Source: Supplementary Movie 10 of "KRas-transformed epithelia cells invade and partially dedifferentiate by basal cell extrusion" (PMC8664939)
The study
The authors use the transparent epidermis of living zebrafish embryos as a model for simple epithelia. They express the oncogene KRasV12 in a mosaic of outer epidermal cells, from the krt4 promoter, and follow by time-lapse imaging what becomes of these cells; some experiments also reduce p53 with a morpholino.

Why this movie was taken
Green cells seen inside the body could be KRasV12 cells themselves or immune cells that have engulfed them, so the authors filmed KRasV12 cells together with macrophages. Green is EGFP marking KRasV12-expressing cells; magenta is most likely the macrophage label, though the available text does not name the reporter. The exact KRas construct, p53 status, embryo age and body region are not stated for this movie. Single panel; the printed clock, read as h:min:s, runs from 0 to 10:02:20 over 140 frames, which works out at about 4 min 20 s per frame. Scale bar 25 µm.

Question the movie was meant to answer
How do the green and magenta signals relate to each other in position and over time?

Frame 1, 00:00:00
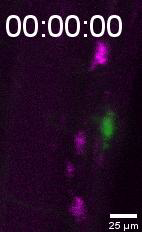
The system is the larval-type skin of a living zebrafish embryo together with the phagocytes that patrol it. The epidermis at this stage is thin, with an outer periderm over a basal layer, and krt4 drives KRasV12 in scattered outer cells, so each EGFP-positive cell sits among normal neighbours. In other epithelia, such mutant cells may be extruded outward and shed, or leave basally into the tissue beneath. Macrophages normally crawl through that tissue, extending processes and engulfing dying or abnormal cells. Engulfed EGFP can persist for a while inside a phagocyte, so an EGFP-positive body within the embryo could be a KRasV12 cell or a macrophage carrying its remains. Following both labels over time can separate these options.

At the start the two populations are distinct. One KRasV12 cell, with a compact body roughly 20 µm long and fainter extensions, contains no obvious macrophage signal. Four separate bodies carry the presumed macrophage label: the brightest, almost 70 µm away, has a tapered process typical of a motile cell, while the nearest clear one lies about 30 µm away, centre to centre. Fainter label just beside the KRasV12 cell may be a thin process or an out-of-focus macrophage. Nothing yet shows engulfment, and the depth of the KRasV12 cell cannot be judged from this view.

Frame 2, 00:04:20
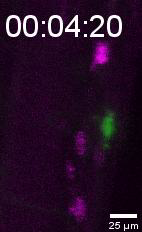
Neither population visibly changed its behaviour over these four minutes. The KRasV12 cell keeps its position, compact body and short lower extension, with no sign of rounding, blebbing or breaking up, and its EGFP still contains no clear macrophage signal.

The presumed macrophages also hold their places. The brightest keeps its tapered process on the same side, and the slight differences in outline among the others are too small to call movement. In other zebrafish studies, migrating macrophages typically cover a few micrometres per minute, so a cell heading for a target could have moved 10 µm or more in this interval. These cells are therefore probably pausing or resident here, rather than being actively drawn to the KRasV12 cell.

The faint label just below the KRasV12 cell persists, which makes a dim or out-of-focus macrophage somewhat more likely than a fleeting process, but contact cannot be established in this view.

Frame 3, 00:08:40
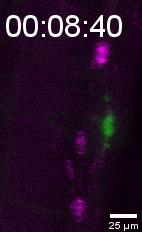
The EGFP-positive cell shows its first change: a small, faint EGFP spot lies about 12 µm beyond its upper end, while the main body and lower extension hold position. The spot could be the tip of a thin process too dim to trace back to the body, a shed fragment, or something drifting into focus. A process reaching that far in about four minutes would imply roughly 3 µm per minute, fast for an anchored epidermal cell but ordinary for a motile one. One frame cannot decide. I called this body a KRasV12 cell earlier, but a phagocyte carrying EGFP remains possible.

The presumed macrophages remodel in place without travelling. The brightest has a less distinct process, one small body is slimmer, and the faint label below the EGFP-positive cell now looks like a slanting strand, perhaps a thin macrophage process. None has clearly approached the EGFP-positive cell, and its body still shows no obvious macrophage label.

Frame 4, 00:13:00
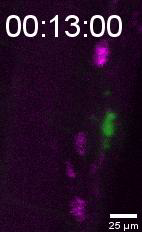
The EGFP-positive cell is remodelling its upper side while staying anchored. Its upper end has become a distinct lobe, tilted away from the nearest macrophage, while the main body and lower extension hold position. The faint spot beyond it has moved about 5 µm farther out, to roughly 17 µm from the body. That displacement, just over 1 µm per minute, weakens my idea of a static object drifting into focus. It fits either the tip of a thin, extending process or a small detached fragment being carried away. With no visible link to the body, and the spot now dimmer, neither is settled. A probing process would suit a cell that has become protrusive, whether a KRasV12 cell or an EGFP-carrying phagocyte.

The presumed macrophages still change shape without travelling: the brightest has lost its visible process and one small body has become wedge-shaped. The dim strand ends near the EGFP-positive cell's lower extension, so a touch there is possible, but the EGFP-positive body shows no clear macrophage label.

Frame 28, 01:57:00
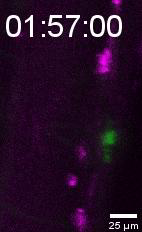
The EGFP-positive cell has lost the protrusive side it showed earlier. The faint spot beyond it kept travelling outward at roughly 1.6 µm per minute, reached about 30 µm from the cell by 0:22, stalled within about 10 µm of the brightest macrophage and faded by about 0:30. It was never seen drawing back, so a shed fragment or something carried away fits better than a retracted process, though it could also have left focus. The macrophage shows no visible EGFP afterwards.

The upper lobe itself persisted much longer and disappeared between about 1:23 and 1:40. For the preceding half hour, clearest at 0:52–1:14, the lobe and the base of the body carried a weak trace of macrophage label, which could be a thin process touching the cell, but the signal is too faint to be sure. The main body has since shortened from roughly 23 to 15 µm and become rounder, while the lower extension persists. Actomyosin contraction, loss of the lobe or tilting in depth could explain this, and there is no clear fragmentation of the body.

The macrophage bodies have not closed in: all shifted 6–12 µm the same way, probably through embryo growth or drift, and the nearest remains about 30 µm away. Locally they still remodel, and the brightest now has a faint strand running toward a macrophage-labelled body newly seen at the field's edge. At 1:57 the two labels are separate.

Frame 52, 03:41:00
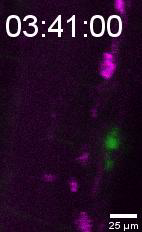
The EGFP-positive cell has become protrusive again without leaving its site. A lobe has returned on its upper side, and its lower extension now ends in a distinct blob about 21 µm from the body's centre, up from about 16 µm, with a faint link remaining. The earlier rounding therefore looks like a reversible contraction or tilt, and less like the start of death or extrusion.

Phagocyte activity has increased around it. A macrophage-labelled body has appeared farther inside, probably by migrating in or rising from another depth. A faint, thin macrophage signal shifts from beside the nearest macrophage toward the brightest one within minutes, passing the EGFP-positive cell and ending as a small spot about 30 µm from it. It could be a fast, thin cell or successive processes.

The nearest macrophage still sits about 30 µm away, now with a pointed outline, after the whole field drifted roughly 4 µm. The persistent dim strand again approaches the lower extension, so contact there is possible but unproven. The labels do not clearly overlap at any time in this stretch, so nothing here indicates engulfment.

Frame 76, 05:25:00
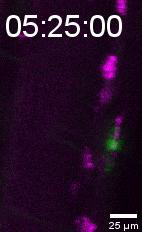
A macrophage is engaging the EGFP-positive cell, and this began almost an hour ago. Macrophage label first clearly overlapped the cell at 4:28, as a small spot on its upper side. By 4:37 label lay at the body's lower edge instead, while a second bright spot appeared beyond the upper lobe. From 4:41 that spot lengthened into a strand reaching down to the lobe, and it has stayed there since. This fits a thin macrophage, or successive processes, probing along the cell, although one passing just above or below would look the same because depth is not resolved.

At 5:25 the strand is about 25 µm long and lies along the upper lobe. Over the last 13 minutes its far end drew in by roughly 10 µm while label spread from the lobe to the middle of the EGFP-positive body, as if the macrophage were sliding onto it. Early engulfment is possible, but the body keeps its site, size and EGFP signal, so nothing shows that material has been taken. Its lower extension has dimmed, through retraction, loss of material or a focus change.

The nearest earlier macrophage is probably not the source: it has elongated but remains about 27 µm away with no visible link. Elsewhere, a dim macrophage-labelled body now sits beside the brightest one, while one small body has vanished and another has faded, so phagocytes are probably moving through this layer.

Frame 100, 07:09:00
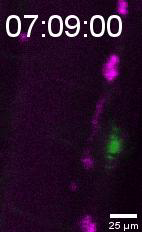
The macrophage contact was long but did not consume the EGFP-positive cell. The strand drew fully onto the cell, condensing into a compact spot on its upper side at 5:38, and a second strand or spot followed there between about 5:47 and 6:00. From about 6:04 the label lay at the body's lower edge. It then sat beside the lower extension from about 6:22 to 6:51, and a separate spot farther below faded out by 7:05. The likely reading is one or two thin macrophages crossing the cell from its upper to its lower side, gliding over or under it. Counting from 4:28, clear overlap came and went for about two hours. In larval zebrafish skin, leukocytes often probe other Ras-transformed cells for more than 2 h (PMC3001901), so this duration is not unusual.

Throughout the overlap the body kept its site and nearly constant EGFP, and it is now bright, about 15 µm long and free of obvious macrophage label. No departing macrophage visibly carries EGFP. This weakens early engulfment and favours probing or passage at another depth, although a small bite could go unseen.

Phagocytes keep surveying nearby. Below the brightest macrophage, the dim body has become a strand about 40 µm long whose lower end extended recently at roughly 3 µm per minute. It passes the EGFP-positive cell with a gap of over 10 µm, so it probably follows a shared tissue path rather than homing on this cell. The cell's lower extension, which lengthened again from about 6:50, is now faint and broken up.

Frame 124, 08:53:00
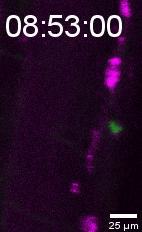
The EGFP-positive cell first shed or lost its extensions, then moved off the site it had held for over seven hours. Between 7:09 and 7:44 the lower extension disappeared and the bright body shrank to a round remnant about 12 µm across, while a faint EGFP patch stood out about 20 µm beyond its upper side. From about 7:50 to 8:14 the body advanced roughly 12 µm toward that patch, at about 0.5 µm per minute, and the two became one. Protrusion ahead, loss of the rear and slow advance suit a migrating cell that pulls itself into its leading lobe. The macrophages barely moved meanwhile, so drift cannot explain it.

The body has also lost roughly 60% of its in-focus EGFP signal since 7:09, most of it before the move. The cell may have lost cytoplasm, retracted material or shifted in depth, and removal by a phagocyte cannot be excluded because no macrophage visibly carries EGFP. During the last 13 minutes it changed from round to wedge-shaped and crept only 2–3 µm.

The brightest macrophage has elongated and shifted about 5 µm toward it, but its main upper process points away. The former nearest macrophage is no longer distinct from a 40 µm macrophage-labelled strand at its site, whose upper end lies about 10 µm from the EGFP-positive body. The labels do not clearly overlap, so engulfment remains unproven.

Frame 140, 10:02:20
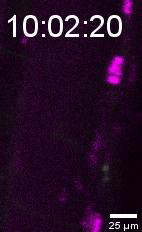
The EGFP-positive body left as one piece, and only later broke up and faded. From 8:57 to 9:06 it swept about 36 µm toward the lower macrophages, reaching over 5 µm per minute, and by 9:10 it had stopped about 43 µm from its 8:53 site. It lengthened along its path to roughly 21 µm and narrowed to about 6 µm. Its summed EGFP hardly changed and the macrophages stayed put, so this was a moving object and not a frame shift, a change of focus or scattered debris. That is about ten times faster than its earlier creep. It fits an amoeboid-like, squeezed cell, transport by a weakly labelled phagocyte, or passive carriage along a tissue space; the movie does not separate these.

It stopped near where the cell's lower extension once ended, beside the lower end of the long macrophage strand. There it pinched into two lobes, separate spots about 5 µm wide by 9:32, and its EGFP then fell by about 80% between 9:10 and 10:02 while the brightest macrophage kept its label. Fragmentation with degradation is likely, but sinking out of focus also fits.

The spots now look like a weak mixture of both labels mainly because EGFP has faded; a faint signal in the macrophage channel has stayed nearly level since about 9:36. Remains inside a dim macrophage or autofluorescence could give this. A faint macrophage-labelled patch also appeared at the cell's 8:53 site as it left. Phagocytic clearance is therefore plausible, but engulfment itself was not seen.

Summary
In this epidermis, a KRasV12-expressing cell can persist, leave or die, while macrophages survey the tissue and can engulf cells or remains. The EGFP-positive body held its site for over seven hours, changing shape: it extended at 0:08–0:13, was compact by 1:57, and was protrusive again at 3:41. Most macrophage-labelled bodies stayed separate, and the brightest one's slow advance is largely shared tissue drift. From 4:28 to about 6:30, thin macrophage-labelled strands and spots came and went over the EGFP-positive body, passing from its upper to its lower side, yet its EGFP and size hardly changed. Between 7:09 and 7:44 it lost its extensions and much of its in-focus EGFP, then crept toward its leading lobe at about 0.5 µm per minute. From 8:57 to 9:06 it swept as one elongated body about 36 µm the other way, at up to about 5 µm per minute. It stopped near a macrophage strand, pinched into two spots by 9:32 and faded to 10:02. Fragmentation with phagocytic clearance is plausible, but sinking out of focus also fits.

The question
The movie answers this partly. EGFP and the presumed macrophage label mark separate bodies for most of the recording. The persistent EGFP body is therefore unlikely to be a strongly labelled macrophage, though a weakly labelled or unlabelled phagocyte cannot be excluded, especially during the fast move at 8:57–9:06. The labels clearly overlap on and off for about two hours (4:28–6:30), with at most about a quarter of the main body covered, and then separate with the EGFP body intact. That favours probing or passage at another depth over engulfment; leukocytes in larval zebrafish skin often probe other Ras-transformed cells for more than 2 h (PMC3001901). A weak trace of macrophage label on the cell at about 0:52–1:14 may be an earlier touch. The weak mixture at 10:02 arises mainly because EGFP fades over a faint, steady signal, so it is not decisive. No bright macrophage visibly acquires EGFP. Depth is unresolved and only one EGFP cell is followed.

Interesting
First, the EGFP spot beyond the cell moved outward at about 1.6 µm per minute until 0:22, stalled close to the brightest macrophage and faded by about 0:30. A shed fragment fits better than a retracted process; confidence is low. Membrane-targeted labelling with fast z-stacks would separate these.

Second, the EGFP-positive body switched from slow creeping to a fast sweep in the opposite direction, about ten times faster, while conserving its EGFP. This could be a change to an amoeboid-like mode after loss of its extensions, or transport by a phagocyte or along a tissue space. Confidence is high for the movement and low for its cause. A nuclear marker in the KRasV12 cell with a bright macrophage membrane label, in fast z-stacks, would test it.

Third, the brightest macrophage stayed near its site for ten hours while thinner macrophage-labelled strands, and finally the EGFP body itself, travelled roughly parallel to the same line. This suggests resident and patrolling behaviours, perhaps guided by a vessel, nerve or tissue boundary. Confidence is moderate for the behaviours and low for the guide. Photoconverting single macrophages alongside vessel and nerve markers would test both.

